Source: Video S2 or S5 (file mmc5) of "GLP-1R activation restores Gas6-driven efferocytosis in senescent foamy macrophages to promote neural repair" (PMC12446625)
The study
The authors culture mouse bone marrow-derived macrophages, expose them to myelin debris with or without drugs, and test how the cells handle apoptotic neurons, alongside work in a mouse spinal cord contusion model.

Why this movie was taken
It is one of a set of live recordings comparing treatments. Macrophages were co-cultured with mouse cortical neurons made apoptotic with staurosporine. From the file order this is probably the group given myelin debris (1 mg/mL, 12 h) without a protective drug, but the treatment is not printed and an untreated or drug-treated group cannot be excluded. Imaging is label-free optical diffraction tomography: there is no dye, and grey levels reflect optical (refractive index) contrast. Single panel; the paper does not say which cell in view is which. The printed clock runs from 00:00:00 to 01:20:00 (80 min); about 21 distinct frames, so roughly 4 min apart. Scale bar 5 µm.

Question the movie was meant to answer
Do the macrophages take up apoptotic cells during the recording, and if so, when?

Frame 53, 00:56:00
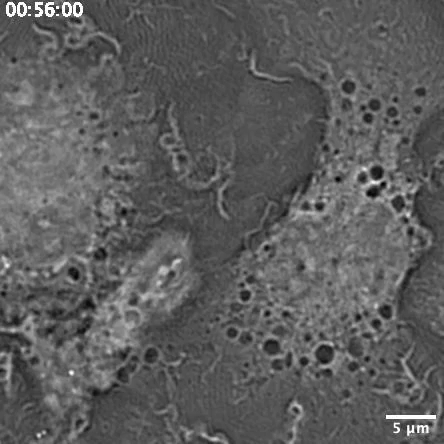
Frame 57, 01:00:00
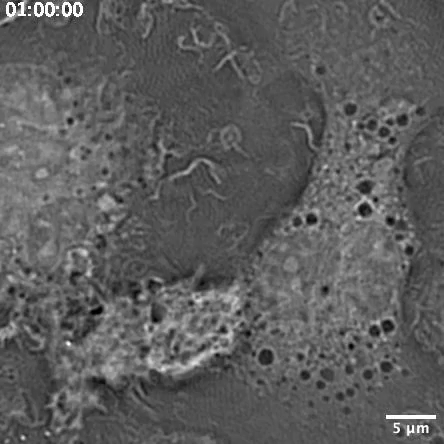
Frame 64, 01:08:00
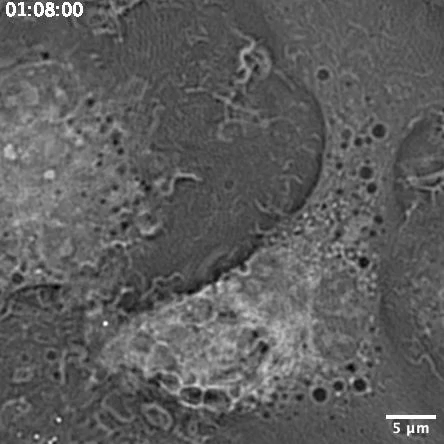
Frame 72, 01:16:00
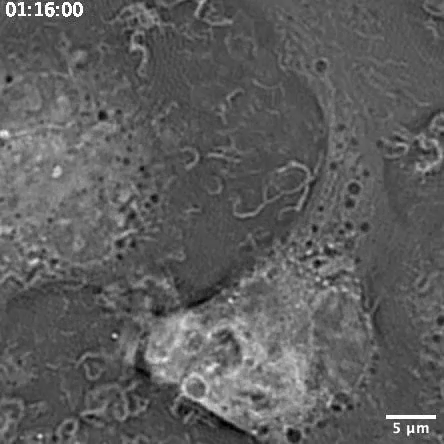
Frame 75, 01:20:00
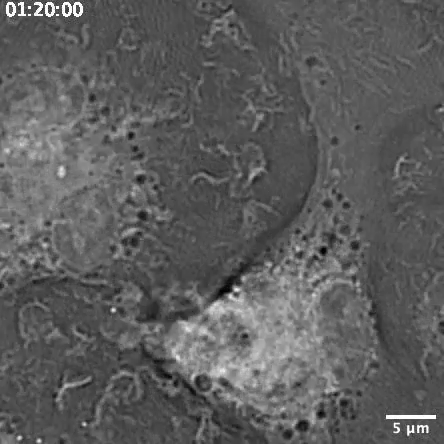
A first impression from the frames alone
The coarse cell crosses to the elongated macrophage and their shared border disappears. Seen: a lobe about 10 µm long appears between 52 and 56 min and reaches the elongated cell's flank at 60 min. By 64 min the border is lost and one continuous edge runs along both cells. They stay together to 80 min, with the coarse mass beside a smooth oval that is probably a nucleus. No cup, vacuole halo or condensed corpse is visible. Inference: one cell overriding the other is simplest. Early macrophage fusion, tight adhesion, or entry of one living cell into the other would also erase the border. This is the only event that could be mistaken for, or conceal, an uptake. The coarse mass has no clear nucleus of its own, so its identity remains open.

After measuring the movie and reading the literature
Macrophage meets a coarse cell; their gap vanishes
In one recording a coarse-textured cell reaches a macrophage and the gap between them disappears within about 8-12 minutes; the paper prints these frames as its untreated example of a macrophage eating a dying cell, but this single-plane movie cannot show that the cell went inside or was dead.

What is missing comes first. Whether the coarse cell was dead, was a neuron, or ended up inside the macrophage cannot be tested in one label-free plane that stops at 80 min.

What is seen is one real event. The movie has 21 distinct images without a splice. A profile between the cells reaches background in 2 of 2 images before contact, dips at 60 min, and never reaches it in 5 of 5 later images. The measure behaves where the answer is visible: it finds a low point in 4 of 4 images of mmc6, where cells stay apart, and loses it in mmc8, where they merge. A coarse lobe about 10 um long makes the contact. One outline then holds coarse material and a nucleus-like oval to 80 min, with a texture step between them.

The paper has already reported it. Fig. 2C prints this movie as the untreated control and outlines the coarse object as the target. The text calls it engulfment completed within 20 min, which fits only when counted from contact near 60 min. The brief's guess of the myelin-debris group is wrong. The event that the first reader thought might be mistaken for uptake is the uptake the authors claim.

Comparison movies lean the same way but are few. A coarse mass merges in 2 of 5 (mmc8 measured, mmc10 by eye). In mmc8 it later turns granular, which overlap alone would not explain well. It does not merge in mmc6 or mmc9; mmc7 shows a bright corpse with a different look. With one field per condition this says nothing about treatment. Fig. 4H shows outlines lost by 80 min in 3 of 5 rows, and Figs S3I, S4C and S6E give the paper's own counts.

Several measurements speak against a confident reading. An apparent fall in joint area did not survive remeasuring: there is no consistent loss from 60 to 72 min. No cup or halo is visible. The coarse mass changes more between images (0.68) than three other targets (0.86-0.99), although this is no viability test.

I put uptake or wrapping at 60%, overriding at 23%, uptake of a living or early-apoptotic cell at 11% and fusion at 4%. Macrophages enveloping corpses are well known. Nothing new in biology remains, only the caveat that this example does not by itself prove internalisation. The stored refractive-index volume at 60-80 min would test it.

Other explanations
1. One cell overriding or underlapping the other, no uptake: about 23%. For: shared edge, persistent texture step, no vacuole, area unhelpful, single plane. Against: no separation in the remaining 16-20 min; in mmc8 the coarse mass becomes granular. Untested: z-stack.
2. Uptake or nibbling of a living or early-apoptotic cell: about 11%. For: remodelling and lobe. Against: authors' designation; the match score is not a viability test, since the living left cell scores 0.62 and the elongated body 0.29.
3. Macrophage fusion: about 4%. For: two-nucleus macrophages are visible in mmc7 and mmc10. Against: no second nucleus seen to join; textures stay distinct. Untested: two-dye mixing.
4. Focus, drift or encoding artefact: under 2%.

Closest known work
PMC12446625 (opened): the same recording, reported as efferocytosis. It does not discuss overlap, the missing cup or the remodelling target.
PMC7262594 (opened in passages): nearest independent work; macrophages envelop corpses with lamellipods or draw debris in with filopods. Drosophila in vivo, labelled actin and annexin V; here mouse cells, label-free.
PMC11600601 (opened in passages): review of macrophage fusion from actin protrusions; not shown here.
PMC8191298 (abstract only): erythrocyte uptake by sinking, ruffling or cups.
PMC6220184 (abstract only): macrophage clearance of living cells.
Left as new: no new biology; only the caveat that this example is not proved to be internalisation.

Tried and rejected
Area loss as evidence of internalisation: rejected after remeasuring. Bright-area growth (63 to 149 um2): fits stacking, uptake or rounding alike. Thin lamella reaching the target first: grey 85.8 against 80-82 at 52 min but 81.3 at 56 min, not reproducible. Texture match as viability test: not decisive; matches also fall when the inert mmc8 target is touched (0.33-0.67) and to 0.49 in one mmc6 step. Brightness as a corpse marker: coarse mass 106-116, macrophage bodies 109-115, but outlined targets in mmc6 (110) and mmc8 (86) are not bright either. Splice, drift and focus.

